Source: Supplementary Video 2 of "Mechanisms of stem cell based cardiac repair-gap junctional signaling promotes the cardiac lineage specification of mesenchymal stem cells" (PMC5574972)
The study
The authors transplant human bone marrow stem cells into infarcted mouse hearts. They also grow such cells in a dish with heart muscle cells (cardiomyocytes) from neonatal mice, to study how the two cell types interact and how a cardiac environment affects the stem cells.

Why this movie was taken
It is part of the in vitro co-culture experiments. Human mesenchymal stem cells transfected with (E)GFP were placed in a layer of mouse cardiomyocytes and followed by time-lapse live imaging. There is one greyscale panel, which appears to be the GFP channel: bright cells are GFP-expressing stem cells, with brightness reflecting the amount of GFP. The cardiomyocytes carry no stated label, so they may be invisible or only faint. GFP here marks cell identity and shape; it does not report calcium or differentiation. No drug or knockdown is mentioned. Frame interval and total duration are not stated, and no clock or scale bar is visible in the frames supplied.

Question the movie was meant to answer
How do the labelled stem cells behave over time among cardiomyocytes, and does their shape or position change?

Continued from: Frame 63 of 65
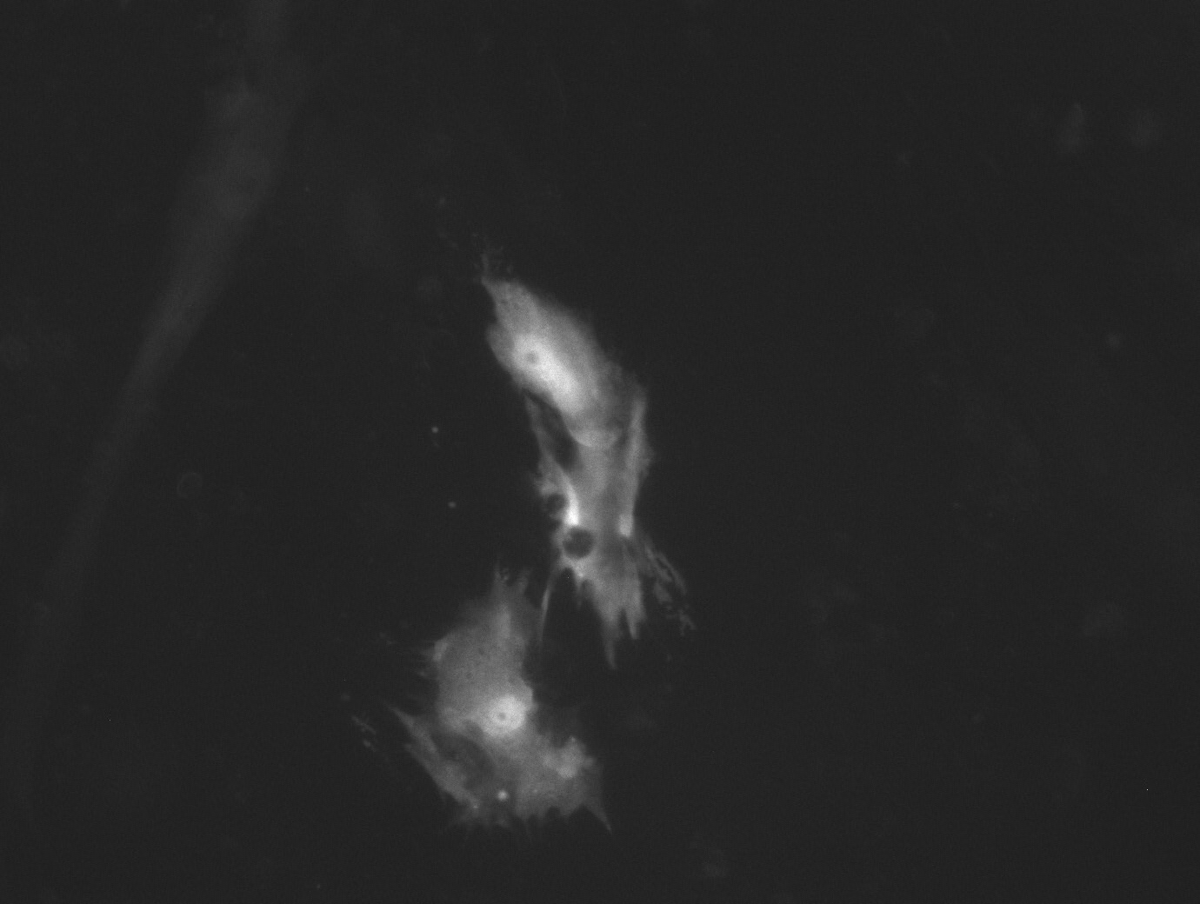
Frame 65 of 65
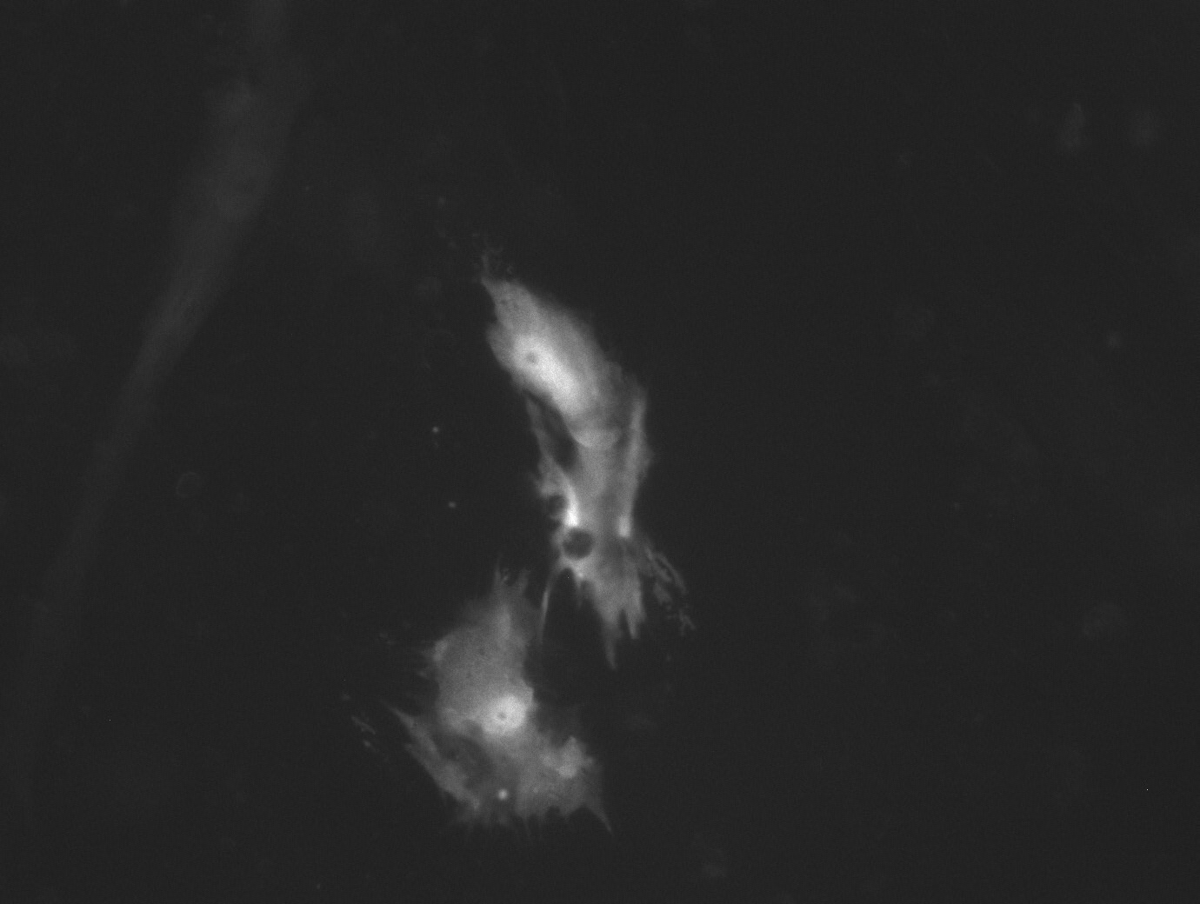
The movie ends with the stem cells being pulled once more. They are still at rest at frame 64; by the last frame the outer strip's lower end is slimmer and drawn inward, the larger hole has shifted toward the lower cell, and the lower cell's nucleus has moved toward the upper group. The displacement is smaller than at frames 38 and 44, so the frame probably catches the pull while it is building or fading. The dim cell moves with them, while the tapered tips and outlying strands stay fixed. The rim around the smaller GFP-poor area has not closed during the movie, so engulfment is unsupported.

An unlabelled beating cardiomyocyte is the likeliest source, with contraction by the stem cells themselves still possible. If beating is responsible, the movie probably spans only seconds to a few minutes, too short to reveal slow crawling. It ends with repeated, reversible tugging and no net migration or lasting shape change, which does not demonstrate electrical coupling or cardiac differentiation.

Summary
Mesenchymal stem cells hold their shape by balancing actomyosin tension against integrin adhesions, and crawl when protrusion and rear release upset that balance. Here soluble GFP outlines a broad lower stem cell, an elongated upper group that may be two overlapping cells, and a distant, weakly expressing cell. None migrated, divided, rounded up or lost its GFP; both nuclei and the hole return to the same places, and total GFP brightness stays within about 1%.

What the cells do is twitch in place. Again and again the middle of the upper group moves toward the lower cell, by about a twentieth of the hole's diameter between rest and the strongest pull, while the lower cell's centre moves the opposite way, and both then recoil. The lower end of the upper group's outer strip is slim and drawn inward in the pulled state (frames 2, 8, 26, 38, 44, 58) and short and blunt at rest (frames 1, 13, 45, 53, 63). Clear pulls come two to six frames apart, most often three, with a four-frame rest at 22 to 25. The tapered tips and outlying strands hardly move. Because the two groups move oppositely and their tips stay fixed, stage drift and focus change cannot explain this. Elapsed times are unknown, and the sampling may be too slow to give the true rate.

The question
The movie answers it for position and shape. The stem cells stay where they are and keep their outlines, but are repeatedly and reversibly deformed. The separate dim cell, a speck beside the upper group, and faint unlabelled outlines on the far side move at the same moments and in different directions, so the pulling extends through the surrounding layer. Beating of unlabelled cardiomyocytes is the likeliest cause, and the authors' legend describes stem-cell contraction consistent with beating of adjacent cardiomyocytes. In their companion calcium movie, a GFP-labelled stem cell's image also fluctuates in step with the calcium-dye oscillations around it.

The movie alone does not show whether the stem cells contract actively or are dragged. The cardiomyocytes are not identified, there is no stem-cell-only control and no calcium signal here. It does not establish electrical coupling or cardiac differentiation, and a recording of a few beats would be too short to test migration.

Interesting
First, the two bright groups draw together on each pull (clear at frames 26, 38 and 44). A cardiomyocyte bridging the gap could pull both, or the stem cells could shorten actively. Confidence in the movement is high, in passive dragging moderate. Faster imaging with labelled cardiomyocytes and calcium in both cell types, before and after blocking myosin or calcium entry in one type only, would separate these.

Second, the round hole and smaller rimmed area exclude GFP throughout and are carried back and forth with the cell, without closing or changing size. They could be vacuoles, or unlabelled cells or debris indenting the stem cell. Confocal stacks with membrane, nuclear and lysosomal dyes would distinguish them.

Third, a thin process runs from the upper group to the very thin margin of the lower cell, where membrane contact cannot be resolved. It stays nearly straight and is carried along with each pull. A retraction fibre under tension is likeliest, but a tunnelling nanotube is possible. Confidence is low. High-resolution actin and membrane imaging would show whether it is attached to the substrate or suspended, and photoactivating GFP in one cell would test for transfer.

